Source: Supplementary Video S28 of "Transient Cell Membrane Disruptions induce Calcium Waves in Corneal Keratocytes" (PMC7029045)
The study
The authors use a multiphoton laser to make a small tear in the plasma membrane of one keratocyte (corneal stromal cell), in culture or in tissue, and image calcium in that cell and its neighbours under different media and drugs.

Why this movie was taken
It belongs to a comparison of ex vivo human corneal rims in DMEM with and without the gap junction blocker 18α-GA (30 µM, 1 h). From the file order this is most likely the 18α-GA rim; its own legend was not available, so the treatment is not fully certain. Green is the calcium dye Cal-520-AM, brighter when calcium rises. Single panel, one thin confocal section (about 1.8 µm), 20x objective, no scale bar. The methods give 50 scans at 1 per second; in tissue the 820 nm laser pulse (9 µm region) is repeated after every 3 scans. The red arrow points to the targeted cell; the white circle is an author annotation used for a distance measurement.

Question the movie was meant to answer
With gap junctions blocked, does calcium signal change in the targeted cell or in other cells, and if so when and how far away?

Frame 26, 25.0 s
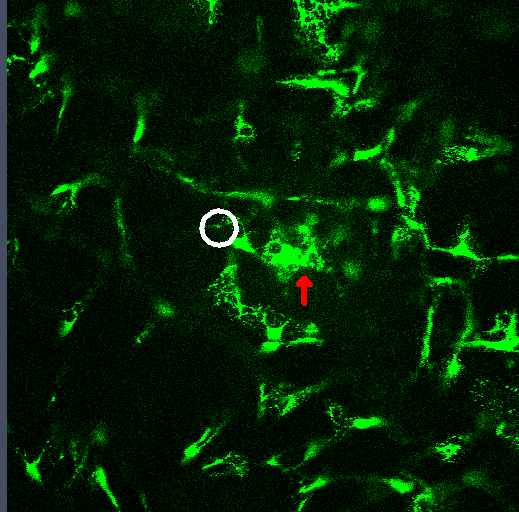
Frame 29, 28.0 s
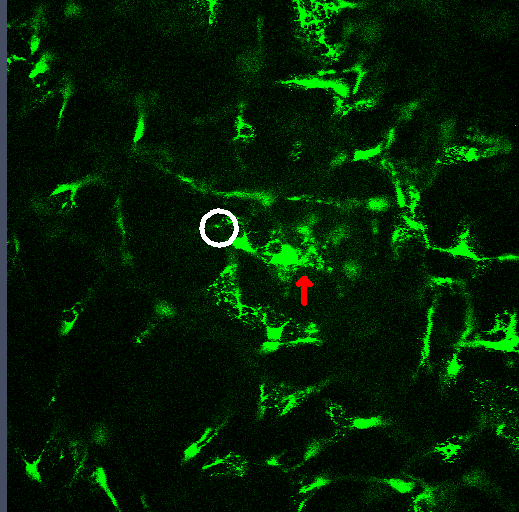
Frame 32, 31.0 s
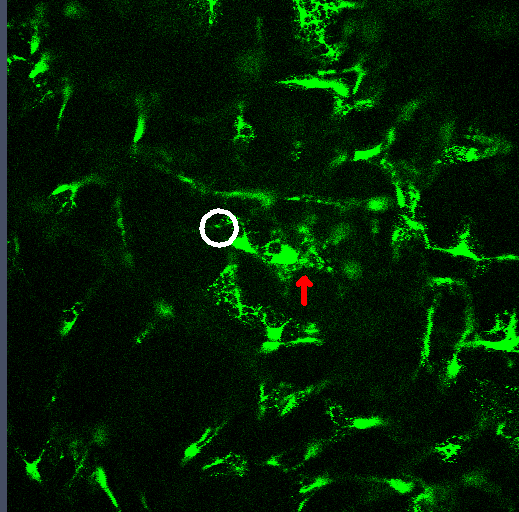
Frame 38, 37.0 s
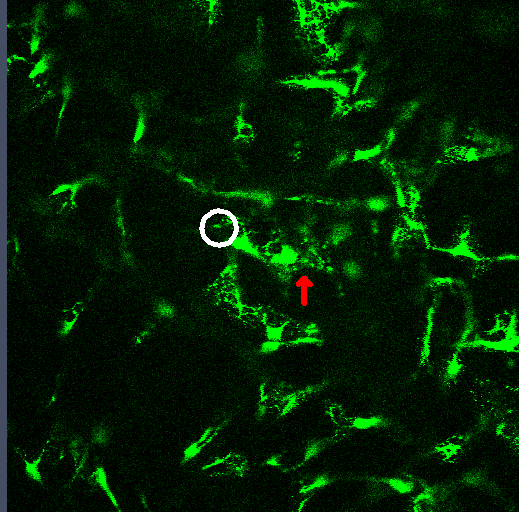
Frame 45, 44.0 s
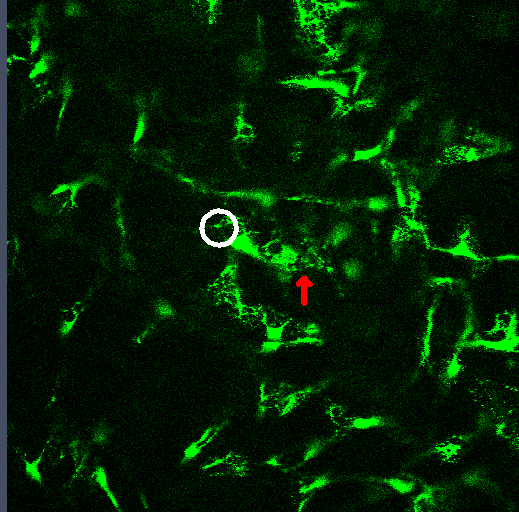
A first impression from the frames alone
Responders look like cells joined to the target by strands, while a similarly near cell stays silent. Seen: the only two definite responders lie on opposite sides of the wound. A strand ran from the small cell toward the target before wounding, and late frames show a thin, beaded line from the target's arrowed end toward the responding blurred profile. The net-like cell below is also close and the halo spread in its direction, yet it shows no clear rise. Inference: freely diffusing ATP should recruit cells mainly by distance, so this pattern hints at contact-dependent spread, such as residual junctions, ATP released at contacts or thin membrane bridges. Unequal purinergic receptors, or saturation hiding a rise in the net-like cell, could also explain it. If the rim did receive 18α-GA, a contact-dependent route would be unexpected.

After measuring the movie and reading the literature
Calcium spreads to some neighbours, skipping others
After one cell in a human cornea was wounded, the only two of nine neighbouring profiles that brightened with calcium were the two that seem to touch it, but this is a single wound, the two are also among the nearest, and in other corneas of the study cells with no visible link responded too.

The deciding tests are missing: contacts mapped in depth, many wounds, a verified block, and apyrase in tissue. What follows is one wound in one 18alpha-GA rim (legend).

Of nine profiles counted around the wounded cell, two brighten by more than half: a small cell on the left (+136%) and a blurred profile on the right (+79%). The other seven change by -4 to +7%. The two responders are the two that look linked. A dim process joins the small cell to the target before wounding, and brightening creeps outward along it over about twenty seconds. Beads that light up with the wound lead to the blurred profile; they are most simply the target's own fine branches, which is inference. The split would arise by chance once in 36, but I chose the profiles and links after seeing the result.

The net-like cell is silent, and saturation does not explain that, since a 10% rise would have shown. But it is not similarly near: its median distance is about twice the responders'. It also visibly joins the small responder through a blurred stalk, so it is a poor example of a cell without contact. A better one is a second blurred profile at the same distance as the responding one. It is silent, and the bead on its side stops before a dark gap. This supports the contact idea, yet receptors, depth and cell health differ too.

Sister rims give mixed answers. In S11 a net-like cell with no visible link brightens strongly, starting 8 s after the target, while a nearer cell does nothing. In S13 a remote profile rises without visible link, but in the same frame as the target; that is too fast for ordinary diffusion, so its cause is unclear. Pointing the other way, in S14 a strand brightens first and then its far end, and in S11 a spot near the target's process tip brightens. Cells without an in-plane link therefore respond in 2 of 4 rims; links outside the section cannot be excluded, and those rims had no blocker. Large spontaneous rises before wounding are rare.

The paper shows this field in Fig 9 and circles the small cell, but plots only the farthest distance. It states that physical connection was not always clear. Figs 4, 5 and 7 add distances and culture counts, not contact. Near gap-junction and far ATP zones are known in astrocytes and endothelium; related drugs have effects unrelated to gap junctions.

Verdict: responders partly confirmed, equal nearness of the net-like cell wrong, contact dependence untested.

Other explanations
(a) Contact-dependent spread (residual gap junctions or ATP release at contacts): about 30%. For: 2 of 2 linked and 0 of 7 not directly linked profiles respond; beads bridge to the responder and not to its silent equidistant neighbour; slow spread from the linked end; in S14 a strand rises at frame 32 and its far end at 35. Against: n = 1 wound; unblinded; the net-like cell joined to the small responder stays silent, though only about 10-20 s were left; S11's unlinked responder; a diffusing signal also reaches the near end first.
(b) Thin membrane bridges (nanotubes): under 5%. No line resolved; the beads step up with the wound and fit fine branches of the target itself (inference).
(c) Small cell is part of the target: about 5%. Against: target core falls 213 to 189 while the small cell keeps rising.
(d) Halo, drift or focus: under 3%. Halo decays while responders climb; a lateral drift or focus change should not spare the equidistant profile. Drift was measured in sister rims only.
(e) Saturation hiding a net-like response: under 5%.

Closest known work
Nearest opened: PMC7029045 (source): same movie; 18alpha-GA shortens but does not abolish spread; connection of responders called unclear. Left as new: only a per-profile count in one wound, 2 of 9, with an equidistant silent profile.
PMC5640625 (opened, passages): astrocytes; lasting near rises through gap junctions, brief far rises through ATP. Same: near, lasting responders. Differs: culture, faster (about 9-23 um/s), no blocker-resistant contact claim.
PMC13738708 (opened, abstract only): endothelial laser injury; first ring carbenoxolone-sensitive, beyond it ATP. Differs: here near responders remain under a blocker.
PMC11023258 (opened, passages): same injury in corneal epithelium; 18alpha-GA and apyrase reported not to reduce spread.
PMC9328419 (opened, abstract passages): carbenoxolone and 18beta-GA inhibit IP3 calcium release at sites unrelated to gap junctions; different isomer and tissue.
PMC3310865 (not opened, search abstract): nanotube calcium signalling in retinal pigment cells.

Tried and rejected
Halo as the cause of the neighbours' rise (halo subtraction); saturation hiding the net-like cell (synthetic rises); spontaneous activity as the cause (pre-wound tiles); drift in sister rims (0.2 px at most). Replaced: bead-gap measures in checks, whose masks merged beads with the blurred profile, by line profiles; merged component averages in a check by small regions. S13 as clean evidence for diffusion is withdrawn because of its same-frame onset.

